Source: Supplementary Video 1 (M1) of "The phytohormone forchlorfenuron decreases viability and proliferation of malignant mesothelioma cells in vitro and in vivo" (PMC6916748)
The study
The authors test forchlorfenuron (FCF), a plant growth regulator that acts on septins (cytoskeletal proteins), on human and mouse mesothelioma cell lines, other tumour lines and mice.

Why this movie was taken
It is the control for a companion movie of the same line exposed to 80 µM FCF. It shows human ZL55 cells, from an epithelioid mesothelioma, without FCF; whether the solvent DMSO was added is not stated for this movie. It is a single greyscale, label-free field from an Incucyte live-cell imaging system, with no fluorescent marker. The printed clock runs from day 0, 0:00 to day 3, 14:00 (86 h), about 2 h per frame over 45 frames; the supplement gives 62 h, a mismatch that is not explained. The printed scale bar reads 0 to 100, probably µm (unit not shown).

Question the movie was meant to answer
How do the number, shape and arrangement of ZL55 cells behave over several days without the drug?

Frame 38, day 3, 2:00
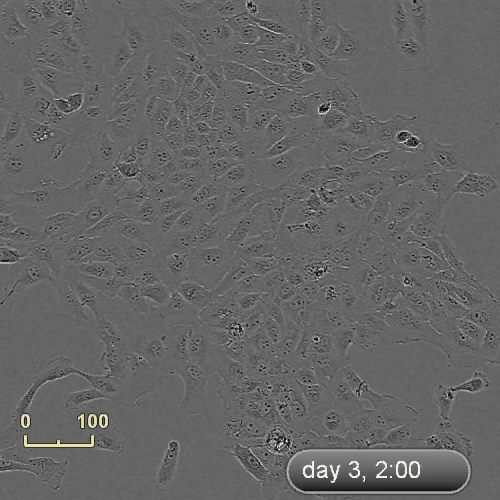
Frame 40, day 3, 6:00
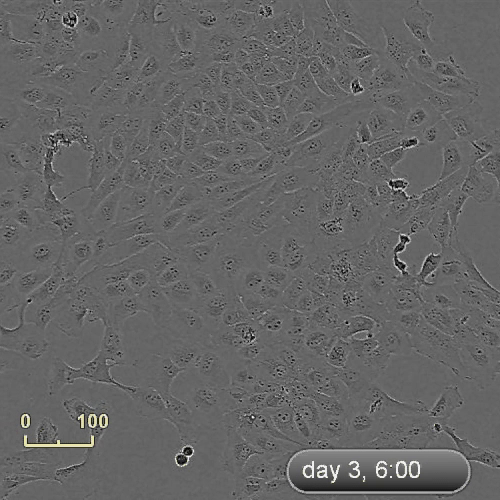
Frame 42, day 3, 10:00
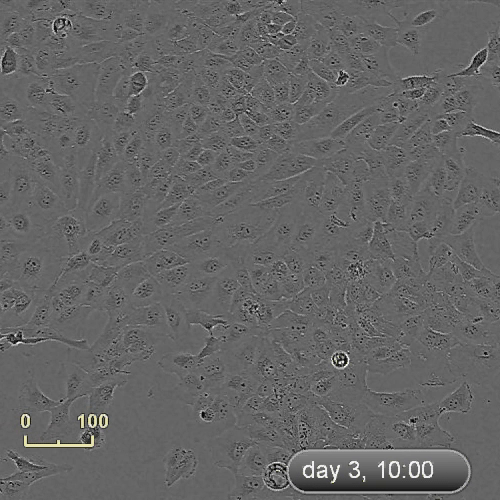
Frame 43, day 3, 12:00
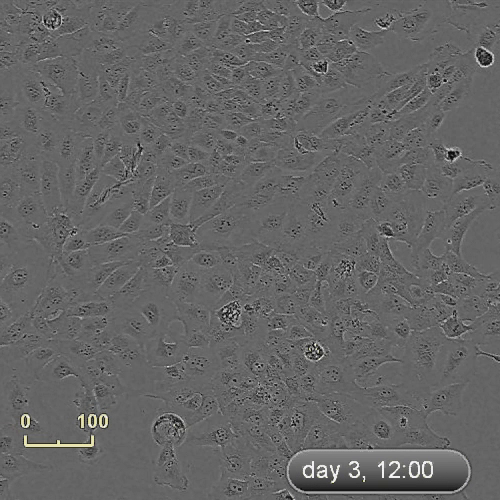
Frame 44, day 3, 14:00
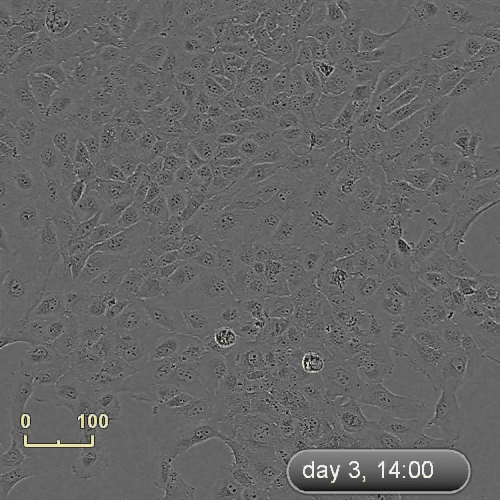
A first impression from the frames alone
A flat, granular cell seems to mature in place into a vesicle-filled sphere. My notes called this body newly arrived, with its origin open. By eye in the close-ups, a coarse-textured flat cell holds almost the same site at 6:00. It becomes a sharper oval at 8:00 and a bright vesicle-filled sphere at 10:00, which stays round to 14:00. A gradual change within roughly 10 µm favours a resident cell that vacuolates and rounds, or one engulfing a neighbour, over a dead cell drifting in. Known routes to such a shape include macropinocytic vacuolation (methuosis-like), entosis and cytotoxic vacuolation. The movie cannot choose between them. This happens in drug-free cells, so vacuolation under FCF would need this background rate subtracted.

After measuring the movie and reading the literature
Bubble-filled round cell appears in untreated cancer sheet
In an untreated sheet of mesothelioma cells, a round body full of bright bubbles appears exactly where a raised, grainy cell sat two hours earlier, but the frames are too far apart, and the match too near chance overall, to show that one became the other.

What counts against the finding comes first. The movie has 2 h between frames, so the same cell cannot be followed with certainty, and automated matching scored no better than random patches. Across frames 30-42, 188 granular sites were followed by a bright body within 8 px only 3 times, against about 2.5 expected by chance. Of seven sphere onsets, 2 had an outstandingly textured precursor at the exact site and only 1 when a 15-px search was allowed. Dye, viability and two-colour tests cannot be run on these frames.

What is seen is narrower. Late in this drug-free movie of ZL55 mesothelioma cells, a sphere packed with bright compartments appears inside the sheet at day 3, 10:00. A granular cell at 6:00 and a raised oval at 8:00 had centres within about 9 µm of it, in a field that shifts by at most 0.2 px. The sphere is not an ordinary dividing cell: it is 25-30 µm wide with 16-22% bright interior, while three dark rounded bodies are 21-22 µm with none.

The ripening is not gradual. Bright pixels go from 4 to 19 to 109, and the oval at 8:00 shows a bright rim and nucleolus-like dots but no clear vesicles. After 10:00 the body moves about 41 µm in 2 h, mostly with the local sheet as judged from a debris speck. A raised cell about 50 µm away at 10:00 may be the oval, moved aside.

Similar spheres occur in frames 21-26, 29-34 and 40-44. One, at frame 29, follows a clearly vesicle-laden polygonal cell at nearly the same place and is a better example than the focal one. In several, small bright compartments give way to a large pale one, which fits merging vacuoles or a cell-in-cell structure (inference). The FCF movie has many vesicular bodies, mostly clustered, but counts were too contaminated to compare, so the suggested background rate is not measured.

I lean to a resident cell that rounded as a vacuole-filled body (about 40%), over a body that arrived (35%) and engulfment (20%). The cause is untested. The source paper does not discuss these bodies, although one untreated ZL55 still shows unlabelled vacuole-bearing cells. Untreated entosis in adherent lines and induced merging vacuoles in mesothelioma lines are known, so this is at most a new case of a known kind.

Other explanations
1. A rounded or dying body arrived from suspension or another focal plane, and the granular cell moved to about (322,386) (about 35%). For: 2 h gaps; loose dark round bodies occur in the movie; granular sites are no better than chance (3 of 188); 5 of 7 onsets lack an outstanding precursor at the exact site; a raised neighbour at frame 42. Against: close coincidence of place; later movement with the sheet.
2. Entosis or engulfment of a neighbour or dying cell (about 20%). For: by frame 44 a large pale compartment with darker material to one side, as in spheres at frames 24 and 29-33; known in untreated adherent lines. Against: no inner cell boundary, entry or second nucleus seen; many small bright compartments fit less well.
3. Normal mitotic rounding (about 3%). For: raised oval at 41. Against: the clear division in frames 39-40 is dark and smooth with zero bright interior; the focal body stays round over at least 4 h without dividing.
4. Drift, focus or encoding artefact (about 2%). Against: shift at most 0.2 px, neighbours sharp.
Methuosis-like vacuolation, lysosomal swelling and vacuolar death are sub-cases of the best explanation and cannot be separated here.

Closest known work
Nearest opened: PMC5624876, entosis in untreated adherent A431 and MCF7 at a constant 1.5-2%; the outer cell rounds in later stages and the inner cell vacuolates. Same: drug-free adherent tumour cells, rounding, vacuoles. Differs: cell-in-cell proven by electron microscopy; not mesothelioma.
PMC6764980 (opened): mesothelioma lines H28 and EMMeso form vesicles that coalesce into large vacuoles after PFKFB3 inhibition (methuosis). Same: tumour type, merging vacuoles. Differs: induced; dextran and electron microscopy proof.
PMC5505699 (opened): mitosis-driven entosis in MCF7 and HCT116 under basal conditions; begins with a visible dividing cell.
PMC4329815 (opened): review of methuosis in treated or Ras-driven cells.
PMC8999537 (opened): a follow-up on FCF analogues that tests ZL55 and has videos; passages returned do not mention vacuoles.
PMC4631112 (abstract only): cell cannibalism in a canine mesothelioma effusion.
Left as new: only that a few vesicle-filled spheres occur in one untreated ZL55 field; no direct match in searches.

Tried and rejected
Granular texture as a forerunner of spheres: 3 of 188 sites against about 2.5 expected by chance, so rejected as a general rule.
Outstanding precursor at each onset: 2 of 7 at the exact site, 1 of 7 with a 15-px search. The large pale sphere (35 px, about 52 µm) of frame 43 had an almost blank site before it.
Template matching of cells across frames: most scores 0.2-0.45, within the random range (medians 0.27-0.30, 99th percentiles 0.49-0.57), so rejected as an identity test.
Automatic counts of vesicular spheres, M1 54 and M2 65: contaminated by dark round pairs and debris, so no rate comparison.
One lineage through frames 28-44: gaps by eye, not claimed.

